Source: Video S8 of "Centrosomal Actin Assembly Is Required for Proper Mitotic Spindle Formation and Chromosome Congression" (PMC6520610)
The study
The authors film actin filaments, microtubules and chromosomes in living cultured mammalian cells as they enter mitosis, and use small-molecule inhibitors of different actin nucleators to ask which of them matter for actin, the spindle and the chromosomes.

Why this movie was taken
It is one of a set of treatments filmed in the same way (solvent DMSO, the Arp2/3 complex inhibitor CK-666, and the formin inhibitor SMIFH2). Here an NIH 3T3 mouse fibroblast received SMIFH2 at 00:00. The treatment is inferred from file order and the three labels; it is not printed in the frames. Three panels show the same field: left, endogenous actin, labelled by a shuttling anti-actin nanobody that can enter the nucleus (green); middle, microtubules, mCherry-β-tubulin (red); right, DNA, SiR-DNA (magenta). Confocal live imaging; printed clock in min:s, 00:00 to 16:50, 91 frames, so about 11 s apart if evenly spaced. Scale bar 5 µm.

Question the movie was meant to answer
With formins inhibited during mitotic entry, what do actin, microtubules and chromosomes do over time, and where in the cell?

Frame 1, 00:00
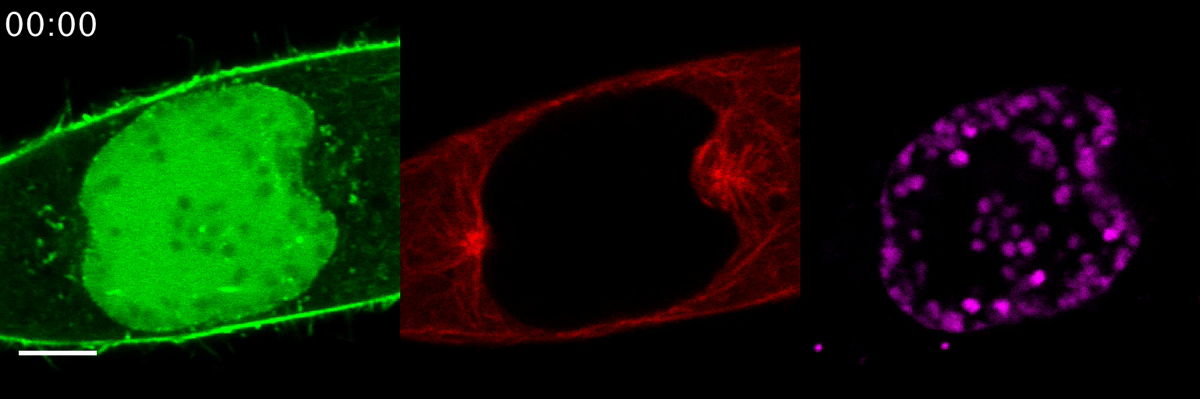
This fibroblast is in late prophase, with its chromosomes condensed but its nuclear envelope still closed. SiR-DNA shows discrete condensed bodies, mostly lining the envelope, and many of them appear as dark gaps in the nuclear nanobody signal. Tubulin remains sharply excluded from the nucleus, so the permeability barrier holds. The two centrosomes already sit on opposite sides, each with a microtubule aster, and one lies in a deep pocket of the envelope, probably pressed in by microtubules and dynein, as in other prophase cells.

Normally the envelope soon breaks down, and microtubules enter, capture kinetochores and build a spindle while the cortex remodels for rounding. Actin can contribute at the cortex, around the nucleus and near the spindle. Formins make unbranched filaments, whereas Arp2/3 makes branched networks; SMIFH2 tests the formin share, though it is also known to inhibit some myosins.

Actin now lines the cortex and fills thin surface protrusions, with puncta in the cytoplasm near both asters. The strong, even nuclear signal is probably mostly nanobody that is unbound or on actin monomers, so it does not indicate a filament network. A few short rods and spots inside may be filaments. With the drug only just added, this is effectively the baseline.

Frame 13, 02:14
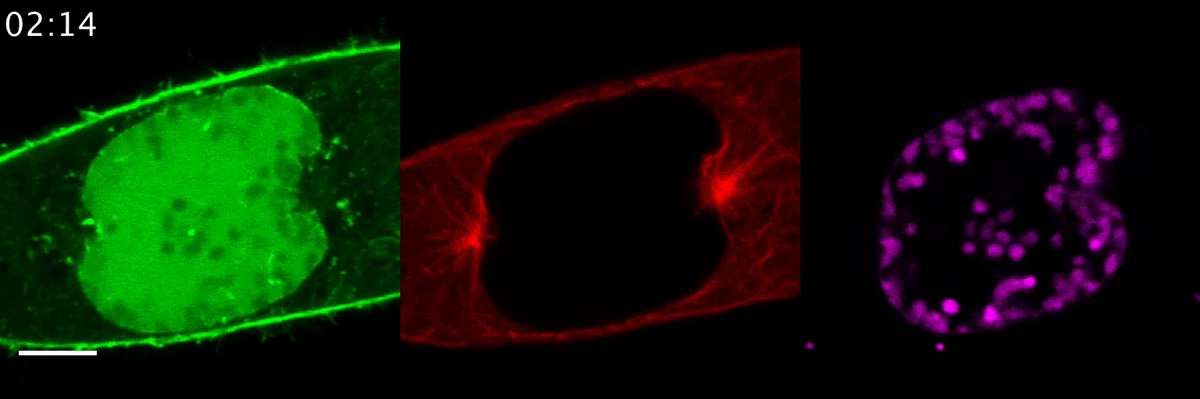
The cell is still in late prophase. Tubulin stays out of the nucleus and the nuclear nanobody signal keeps its sharp edge, so the permeability barrier remains intact more than two minutes after SMIFH2.

The asters are still working on the envelope. One centrosome has pressed a notch into its side of the nucleus, while the opposite one has tightened into a compact focus at its pocket; microtubule pushing and envelope-bound dynein probably contribute. The condensed chromosomes largely hold their places, as expected if many are still tethered to the envelope.

The rods inside the nucleus now look more like real filament bundles. One near the nuclear edge alternates between a rod and a spot and changes angle within tens of seconds, suggesting a short, loose bundle tumbling through the focal plane, although rapid turnover could look similar. Another spot stays put among the chromosomes. Cortical actin and its thin protrusions persist, so there is no clear actin loss yet; existing filaments may simply outlast formin inhibition, or the drug may not have acted fully.

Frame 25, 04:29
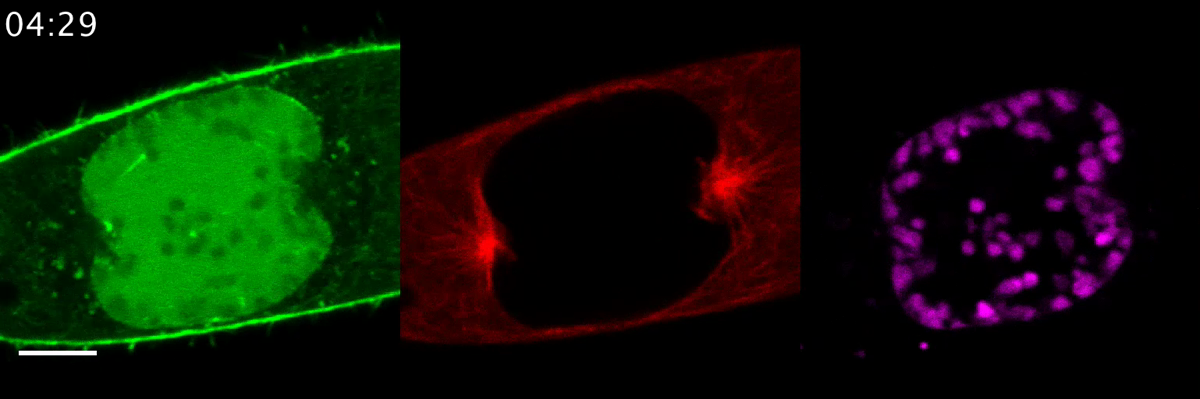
The envelope is still closed, with tubulin excluded from the nucleus, but the asters are deforming it more strongly. The centrosome on the shallower side has driven its notch inward, and since about 03:44 its microtubules have formed a pointed spur into the nuclear outline. The spur probably lies in a fold of intact envelope, because no tubulin spreads beyond it. Microtubule pushing and dynein pulling could both contribute. Actin puncta sit at this notch, but whether they help is unclear. Chromosomes shift only locally with the indented envelope.

Inside the nucleus, a spot beside a peripheral chromosome stayed in place from about 02:59, and a straight rod roughly 2 µm long now extends from it. That modifies the free-tumbling idea: this bundle may be held at one end and swing into the focal plane, although rapid growth is possible. Another rod deeper in the nucleus keeps changing position and angle, while the central spot remains fixed. Nuclear filaments and cortical actin therefore persist over four minutes into SMIFH2.

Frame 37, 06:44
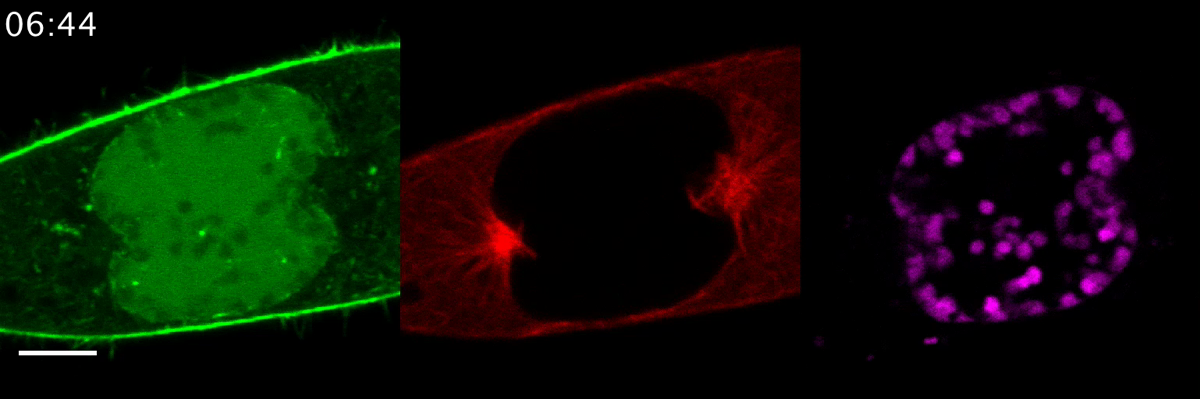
The nuclear envelope still keeps tubulin out, so this cell remains in prophase as the asters push in from both sides. The centrosome on the shallower side advances, deepening its notch and carrying nearby chromosomes inward, while the opposite aster loosens from a compact focus into a fan lining its pocket. Elsewhere the chromosomes barely move.

Nuclear actin bundles are short-lived in this focal plane. The straight rod shrinks to a stub by 04:51 and is nearly gone by 05:14; two others appear, change angle and fade by about 05:36, and another appears near the far pocket at 06:44. Tilting out of focus or disassembly could explain these losses. The central spot persists. Cortical actin and thin protrusions remain strong under SMIFH2.

Nanobody signal gradually dims across the nucleus. Bleaching or altered shuttling could cause this; another possibility is early pore disassembly, which could leak a small nanobody while still holding back tubulin dimers. A matching cytoplasmic rise is not clear.

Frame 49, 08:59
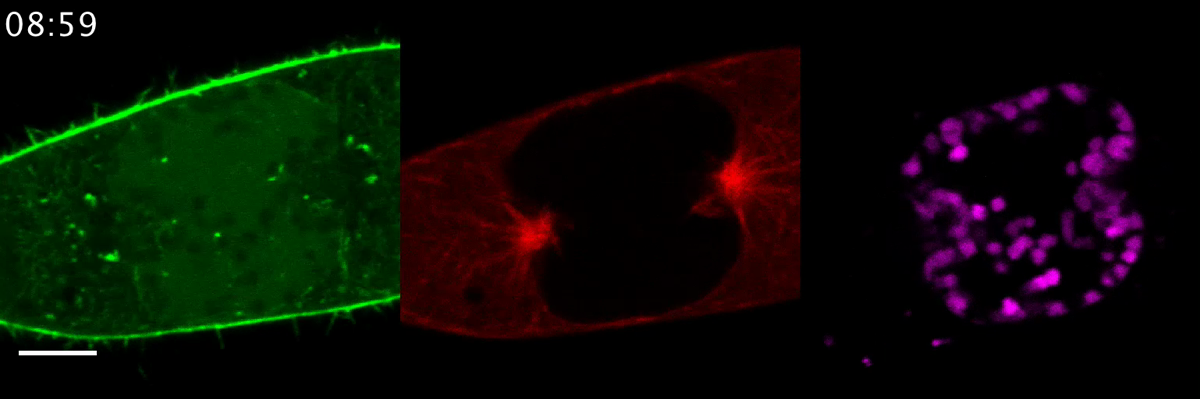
The nucleus is now losing its permeability barrier in stages, the first step of envelope breakdown. Nuclear nanobody continues the decline of the previous minutes at a growing relative rate, from about 3.6 times the cytoplasm at 06:44 to about 1.6 times at 08:59, and its edge blurs. The cytoplasm does not dim, which argues against bleaching alone and favours the leak suggested earlier, probably through disassembling pores, although reduced import or net export would also empty the nucleus. Larger tubulin dimers are still mostly held back, with only a faint haze inside at 08:59, and no microtubules cross the nucleus.

The centrosome on the shallower side moves about 1.7 µm further inward, pushing nearby chromosomes ahead of it. The opposite aster refocuses, while most other chromosomes stay peripheral.

As the soluble pool drains, the central spot and several short rods remain bright, supporting the view that they are filamentous actin. A spot near the upper nuclear edge alternates with a rod. Thin actin strands also follow parts of the nuclear border, so actin assemblies persist nine minutes into SMIFH2, although this cannot distinguish old filaments from new ones.

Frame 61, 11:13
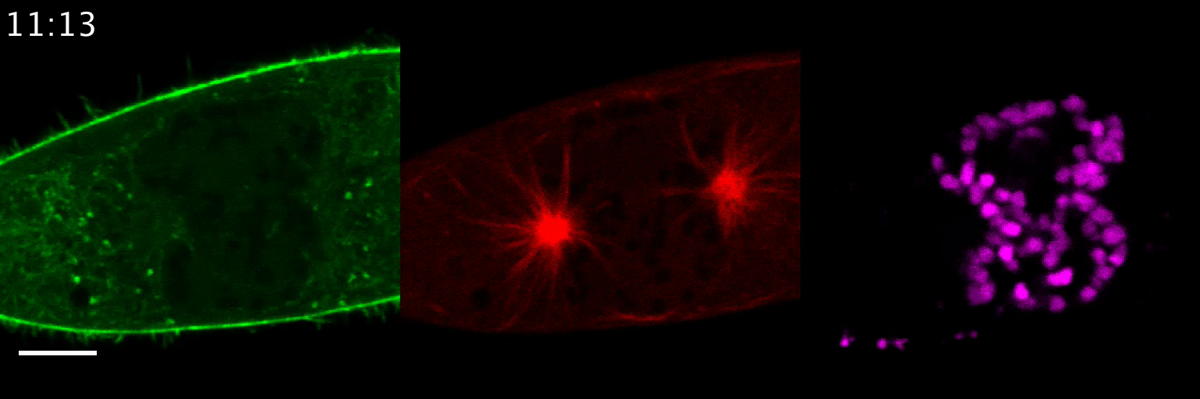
The envelope has now broken down as a barrier. Tubulin haze builds inside from 09:21, passes half the cytoplasmic level by 10:06 and levels off near two-thirds by 10:28, outlining the chromosomes as dark gaps. This completes the staged leak, with tubulin entering after most nanobody had drained. From 10:17 astral microtubules reach into the former nuclear space; no continuous spindle joins the asters yet.

Actin filaments now appear among these early spindle microtubules. From 09:10 a rod about 2 µm long lies among the chromosomes about 4 µm from the stationary centrosome, and microtubules from that aster come into line with it by about 09:55. At 10:28 several thin actin filaments radiate from this aster beside its microtubules. On the advancing side a microtubule bundle enters first, at 10:17, and a fainter actin filament follows its track by 10:40; a brighter curved filament leaves this pole at 11:02. Either polymer can therefore be seen first. Actin is not detected along every bright bundle, so signal leaking from tubulin does not explain it.

Chromosomes gather inward, their overall width falling from about 13.5 to 10 µm, fastest after 10:51. Microtubules probably push and pull them; in human cells, actomyosin on envelope remnants also helps (PMC6634967), but only partial actin strands mark the former border here.

The central nuclear spot fades by about 10:28, while another rod remains at 11:02. Cytoplasmic puncta become denser from about 09:10 on the tapered side. Actin assembly thus apparently continues under SMIFH2, possibly through Arp2/3 or incomplete inhibition. The cortex persists.

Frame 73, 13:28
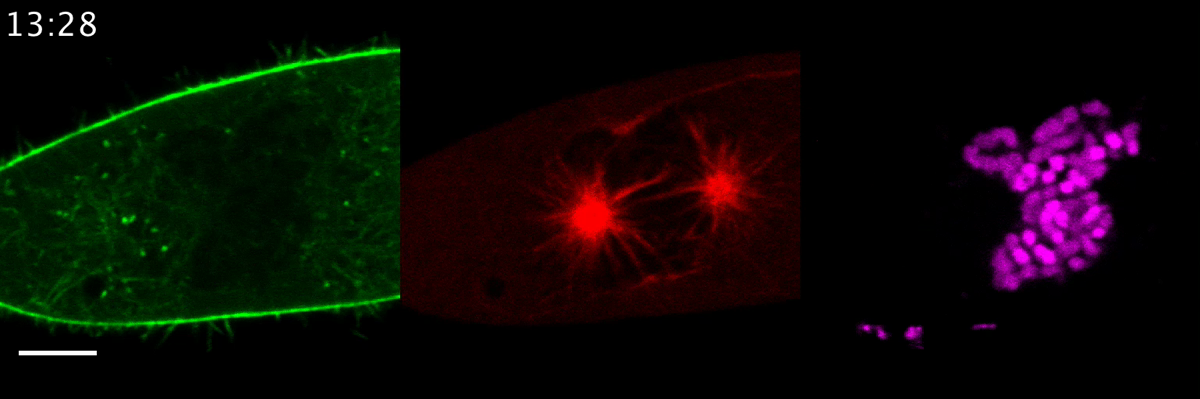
The cell has entered prometaphase and begins turning two separate asters into a spindle. Microtubule bundles first clearly bridge the chromosome region around 12:43 and thicken by 13:28, though tubulin alone cannot show which are attached to kinetochores. The brighter centrosome moves about 2.5 µm inward while its partner barely shifts, shortening the pole-to-pole distance from nearly 12 to about 8.5 µm. The long outward astral microtubules shorten, as expected from faster mitotic turnover. Short bundles above and below the spindle are probably older peripheral microtubules, which dynein gathers inward in other cells.

Actin filaments still extend from the brighter pole into the chromosome region. One curved filament reaches roughly 6–7 µm at 11:36–11:47, following a curved microtubule between the chromosomes, and shorter ones remain until about 12:31. By 13:28 no comparable filament stands out, so this spindle-associated actin is transient in the imaged plane.

The chromosomes between the poles draw in from about 7.5 to 4.7 µm and close the central gaps. They remain an irregular, waisted mass with a few outliers, not a metaphase plate.

Cytoplasmic puncta on the tapered side stay dense until about noon of this phase, 12:00, then decline to near their earlier density, leaving a finer mesh. Cortical actin and protrusions persist, and the tapered end narrows by about 1 µm. Under SMIFH2, early spindle assembly, chromosome gathering and filaments along microtubules therefore all occur.

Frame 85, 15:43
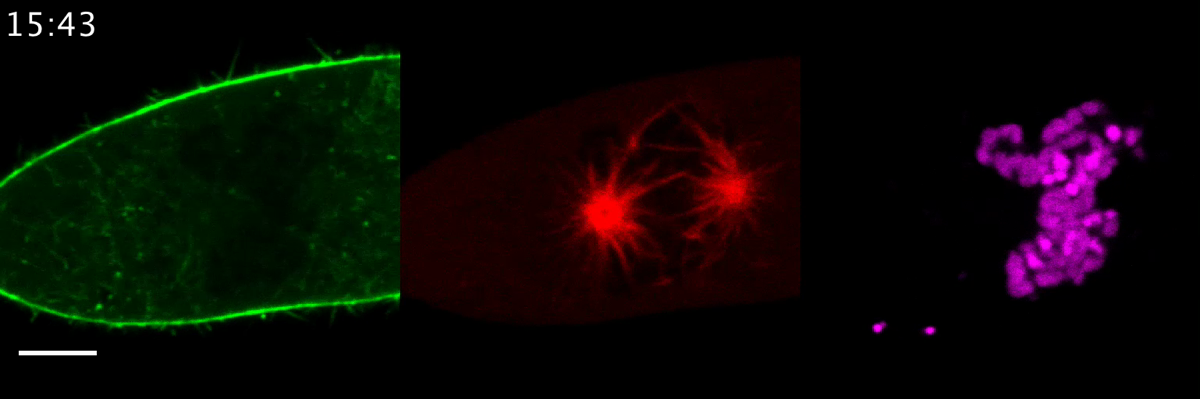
The cell remains in prometaphase, consolidating a bipolar spindle. The poles stay just over 8 µm apart, so the earlier shortening has stopped, consistent with inward and outward forces now balancing. The peripheral microtubule bundle above the spindle loses its long outward extension by about 14:13 and becomes a bowed arch joining the asters, while bundles below shorten or fold inward. This supports the dynein-gathering idea, although local disassembly could contribute.

Chromosomes between the poles draw steadily into a narrower band, from roughly 4.7 to 3.7 µm across. Chromosomes above and below remain spread, including a loop and an outlier, so congression is incomplete.

The tapered end narrows by nearly another 2 µm, faster than before, as spindle and chromosomes drift roughly 1 µm away from it, suggesting retraction or rounding, perhaps driven by cortical myosin. The cortex stays strong. Cytoplasmic actin puncta thin only a little further, and no long actin filament now stands out along the spindle fibres; only scattered puncta and faint short filaments lie near them. Normal mitotic remodelling, delayed SMIFH2 action or a focal shift could explain this quieter state.

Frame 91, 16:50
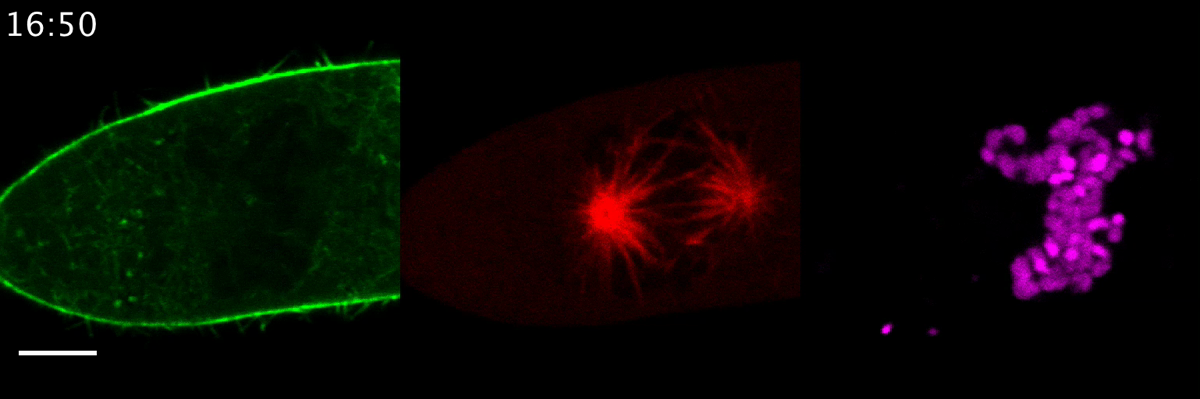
The spindle is filling out from two asters joined by a few bundles into a more continuous spindle, but the cell remains in prometaphase when the movie ends. More microtubule bundles span the chromosome region, and the upper arch breaks into several flatter fibres, probably through bundling and dynein-driven focusing. The dimmer pole spreads into a looser fan. Both poles drift together by about half a micrometre away from the tapered end, so spindle length barely changes, at roughly 8.3–8.5 µm, and opposing forces still appear balanced.

The chromosomes barely rearrange. Their narrow central band, upper loop and outliers persist, so congression has slowed.

The tapered end narrows by a further 1.6 µm at the field edge, supporting continued retraction. Cytoplasmic puncta and fine filaments persist around the actin-poor spindle region, so the earlier thinning is not progressive. Under SMIFH2, cortical and cytoplasmic actin thus survive nearly 17 minutes, and a bipolar spindle forms. Whether formin inhibition delays alignment cannot be judged from this cell alone.

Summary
Mitotic entry dismantles the nuclear envelope so that microtubules from separated centrosomes can reach the condensed chromosomes. This fibroblast began in late prophase, with tubulin excluded from the nucleus while both asters indented the envelope (00:00–06:44). The centrosome on the shallower side drove its notch inward, carrying nearby chromosomes. The barrier then failed in stages: nuclear nanobody declined at a growing relative rate, halving by about 07:06, and tubulin entered from 09:21 and levelled off by 10:28. Actin filaments then appeared beside microtubules reaching in from both asters (about 09:10–12:31), one reaching 6–7 µm. Chromosomes gathered, their overall width falling from 13.5 µm at 08:59 to 9.5 µm by 11:58. Microtubule bundles bridged the asters by 12:43, and pole spacing settled just over 8 µm and stayed there. Chromosomes narrowed into a central band but kept loops and outliers, so the movie ends in prometaphase. Cortical actin and protrusions persisted throughout. The central nuclear actin spot faded by 10:28, and a rod was still present at 11:02. Cytoplasmic puncta on the tapered side became denser from about 09:10, peaked between 10:17 and 12:00, and fell back by about 13:28. The tapered end narrowed slowly from about 05:30 and faster after 12:00.

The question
With SMIFH2 present, actin filaments still formed at the place and time of spindle assembly: they extended from both asters beside microtubules (10:28, 11:02, 11:47) and were no longer prominent by 13:28. Actin also persisted at the cortex, in nuclear rods until around breakdown and in cytoplasmic puncta. The asters entered the nuclear space, formed a bipolar spindle, and gathered and partly congressed the chromosomes. The movie therefore shows no gross formin requirement for spindle-associated actin or these steps. Companion movies point to Arp2/3 instead: the DMSO cell has a star of actin at its aster and filaments among the chromosomes, while the CK-666 cell shows no such aster-linked actin, loses its microtubule asters and keeps its chromosomes scattered about 12 minutes after breakdown. These are single cells in single planes, so drug effect, focus and cell variation cannot be fully separated. This movie cannot show normal timing, complete formin inhibition or final alignment, and its treatment is inferred.

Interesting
First, nanobody left the nucleus about two and a half minutes before tubulin filled it, comparing half-times. The same order appears in the DMSO and CK-666 movies, so it is probably not an effect of SMIFH2. Stepwise pore disassembly is one explanation; lost import or altered export could contribute. Co-imaging inert tracers of different sizes with a tagged nucleoporin would test it.

Second, prophase nuclei may contain actin bundles independent of Arp2/3. Short rods changed angle and spots outlasted the soluble pool, and similar rods persist in the CK-666 cell, even after breakdown. Filaments are therefore likely, though the nanobody might stabilise them. Phalloidin staining without nanobody, rapid volume imaging and nuclear-targeted non-polymerisable actin would test this.

Third, actin and microtubules share tracks into the nuclear space, but neither always comes first. At the stationary pole an actin rod lay in place about 45 seconds before microtubules lined up with it; at the advancing pole a microtubule bundle came before the actin filament. Actin might guide microtubules, grow along them, or be swept into line by them; a rod left over from prophase could also be captured. I am confident in the shared tracks, less in the order, because filaments enter and leave the focal plane. Fast volume imaging of both polymers after acute Arp2/3 or formin loss would test it.

